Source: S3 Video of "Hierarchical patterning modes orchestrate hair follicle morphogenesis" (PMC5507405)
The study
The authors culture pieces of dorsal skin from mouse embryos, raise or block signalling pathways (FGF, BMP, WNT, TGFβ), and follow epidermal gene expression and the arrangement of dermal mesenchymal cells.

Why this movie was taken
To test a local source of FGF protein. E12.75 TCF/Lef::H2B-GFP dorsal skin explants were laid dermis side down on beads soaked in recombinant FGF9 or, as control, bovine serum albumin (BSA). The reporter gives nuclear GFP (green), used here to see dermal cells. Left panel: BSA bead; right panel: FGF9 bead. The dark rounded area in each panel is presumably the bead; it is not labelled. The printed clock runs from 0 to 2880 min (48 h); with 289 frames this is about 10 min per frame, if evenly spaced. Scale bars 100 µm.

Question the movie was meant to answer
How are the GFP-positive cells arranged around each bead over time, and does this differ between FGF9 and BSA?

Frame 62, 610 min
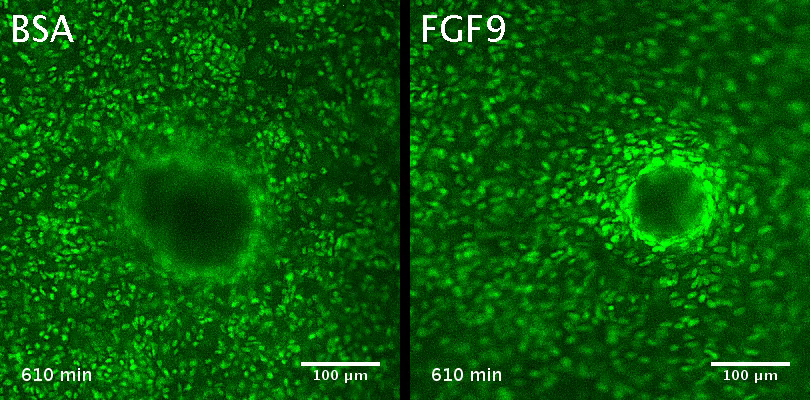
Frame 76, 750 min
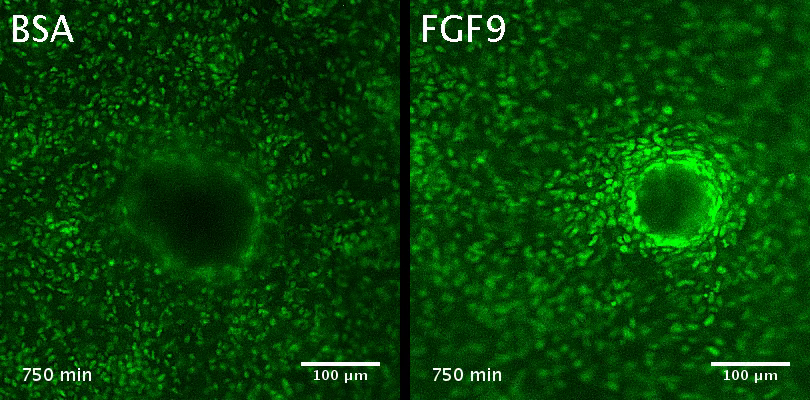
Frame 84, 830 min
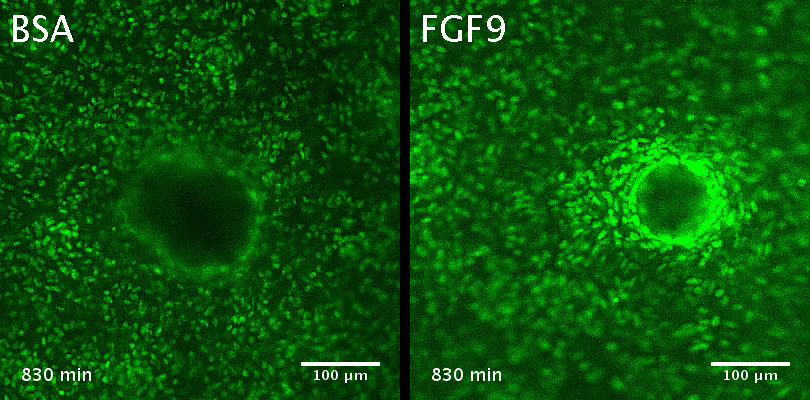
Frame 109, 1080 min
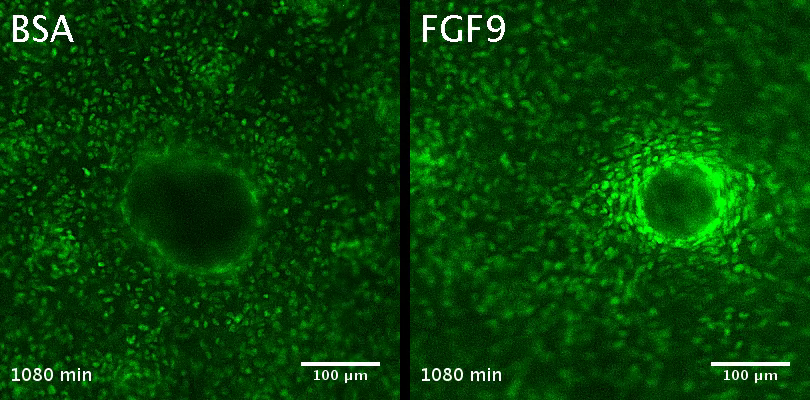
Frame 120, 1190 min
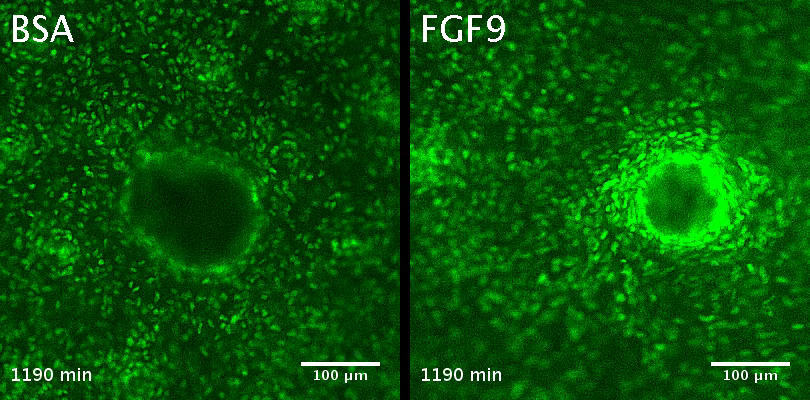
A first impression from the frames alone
Endogenous clusters keep away from the FGF9 aggregate and become visible later in that explant. Small clusters are recognisable in the BSA explant from about 510 min, and by the end sit as close as about 90 µm to the bead. In the FGF9 explant the far-left cluster is evident only near 1000 min and others after about 1600 min, all more than about 180 µm from the bead edge. The FGF9 aggregate may compete for cells or inhibit nearby condensates, behaving as an extra member of the pattern. Focus differs between panels and the FGF9 field shifts plane near 1470 min, so the delay and gap may be partly optical.

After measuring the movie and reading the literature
Hair-follicle clusters stay away from FGF9 bead
In cultured mouse skin, normal hair-follicle cell clusters form close to a control bead but leave a gap of about 0.2 mm around one FGF9 bead; the paper already reports this gap, and the apparent delay holds for only two of three clusters and is not shown to be caused by FGF9.

Developing mouse skin makes regularly spaced clumps of dermal cells, each under an epidermal placode. The first reader saw that natural clumps stay away from the FGF9 bead and seem late there, and proposed that the bead aggregate competes with or inhibits them. The key test, placode markers around beads, is absent from the movie and from the figures viewed, so cause stays untested.

The gap is seen. At this one bead, 3 of 3 FGF9-side clusters lie 218-260 µm from the bead edge; the 7 beside BSA lie 89-214 µm away. Between 60 and 180 µm there are five beside BSA and none beside FGF9, where 2.7 would be expected. Chance is about 0.07 for one bead, and glow hides the innermost zone, but the collared FGF9 beads of Figs 2F and 7C agree by eye.

The delay holds for 2 of 3 clusters. The far-left one starts by 610 min and reaches half contrast at 890 min, within the control range of 680-1100 min. The others reach it at 1660 and 2150 min. Refocusing at frames 147-148 did not create the lower-left one. Bead-free skin also adds late clusters, at 1140 and 1240 min, though not as late and from older skin. Clusters stand far from the beads in the FGF9 explant at 8 h (Fig 2F). So there is no explant-wide delay; whether FGF9 slows its rim cannot be told.

The best explanation is that FGF attracts dermal cells yet suppresses the epidermal signal for placodes. Bath FGF9 leaves 0-3 detected clusters against 19 in control, removes Dkk4 placodes and lowers epidermal active beta-catenin. A comparison with TGFb2 beads only partly helps. They too gather cells, and their nearest clusters, about 190-270 µm from bead centre, are further out than beside BSA (about 150-175 µm): a collar alone moves follicles. FGF9, with a smaller collar, has gaps of about 220-260 µm in Fig 2F, overlapping TGFb2, and 360-450 µm in Fig 7C, exceeding it (by eye, different explants). FGF suppression is thus favoured, with competition a real contributor.

The paper already says the surround has fewer cells and lacks follicle primordia and explains inhibition by bath FGF. Chick skin behaves alike (PMC6383868). What is left are numbers from one bead and two late clusters, so interest is low.

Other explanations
1. Competition: the collar takes the cells or the space. About 25% as main cause, and likely a contributor. For: the paper infers depletion from fewer nuclei; TGFb2 collars also displace clusters. Against: FGF9 gaps in Fig 7C are wider although its collar is smaller; GFP dip is shallow; in Fig 2B cells starting beyond 140 µm did not join natural condensates, though a bead may reach further.
2. The aggregate behaves as an extra member of the pattern, sending its own inhibitor. About 12%. For: natural spacing is 146-174 µm, and chick bead aggregates induce BMP4 and FGF20 (PMC6383868). Against: no such marker was shown at mouse beads; FGF20 beads did not induce Sox2 within 16 h (PMC6107334).
3. Optics or chance: about 3% for the gap given the other beads; chance is about 0.07 for this bead alone.
For the late clusters: ordinary infill or regional staging, about 65%. In bead-free S1, four clusters reach half contrast at 540-640 min and two later ones at 1140 and 1240 min. Against: both late FGF9-side clusters (1660, 2150 min) are later still; S1 is E13.5, not E12.75, so clocks are not matched.

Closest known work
PMC5507405 (source, opened): same experiment; states lack of primordia around the FGF9 collar. Differs only in giving no distance or onset.
PMC6383868 (opened, passages): chick skin; FGF beads gather cells and disrupt the endogenous pattern, bath FGF abolishes all primordia. Same principle, other species.
PMC6107334 (opened, passages): mouse E13.5 dermis; FGF20 beads raise density within 15 µm after 3 h and do not induce Sox2. Same attraction; does not test nearby condensates in whole skin.
Left as new: only numbers for one bead (gap 218 µm against 89 µm) and two late clusters.

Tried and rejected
I first held that TGFb2 beads have ordinary clusters close by, so that cell gathering cannot clear follicles. Zooming in contradicted this: their nearest clusters are also further out than beside BSA. The claim is withdrawn and the probability of FGF-specific suppression lowered from 75% to 60%.
A check gave no output; replaced by a check. A first S4 count counted noise (15-27 'condensates' in blank FGF9 skin); replaced by a check. A first S1 run misread the scale bar; replaced by a check, where low flat traces and label overlaps are discarded. Onsets from the null-percentile threshold were unstable (50-680 min in BSA) and are not used. S2 was only viewed. The claim that the far-left cluster appears near 1000 min is rejected.

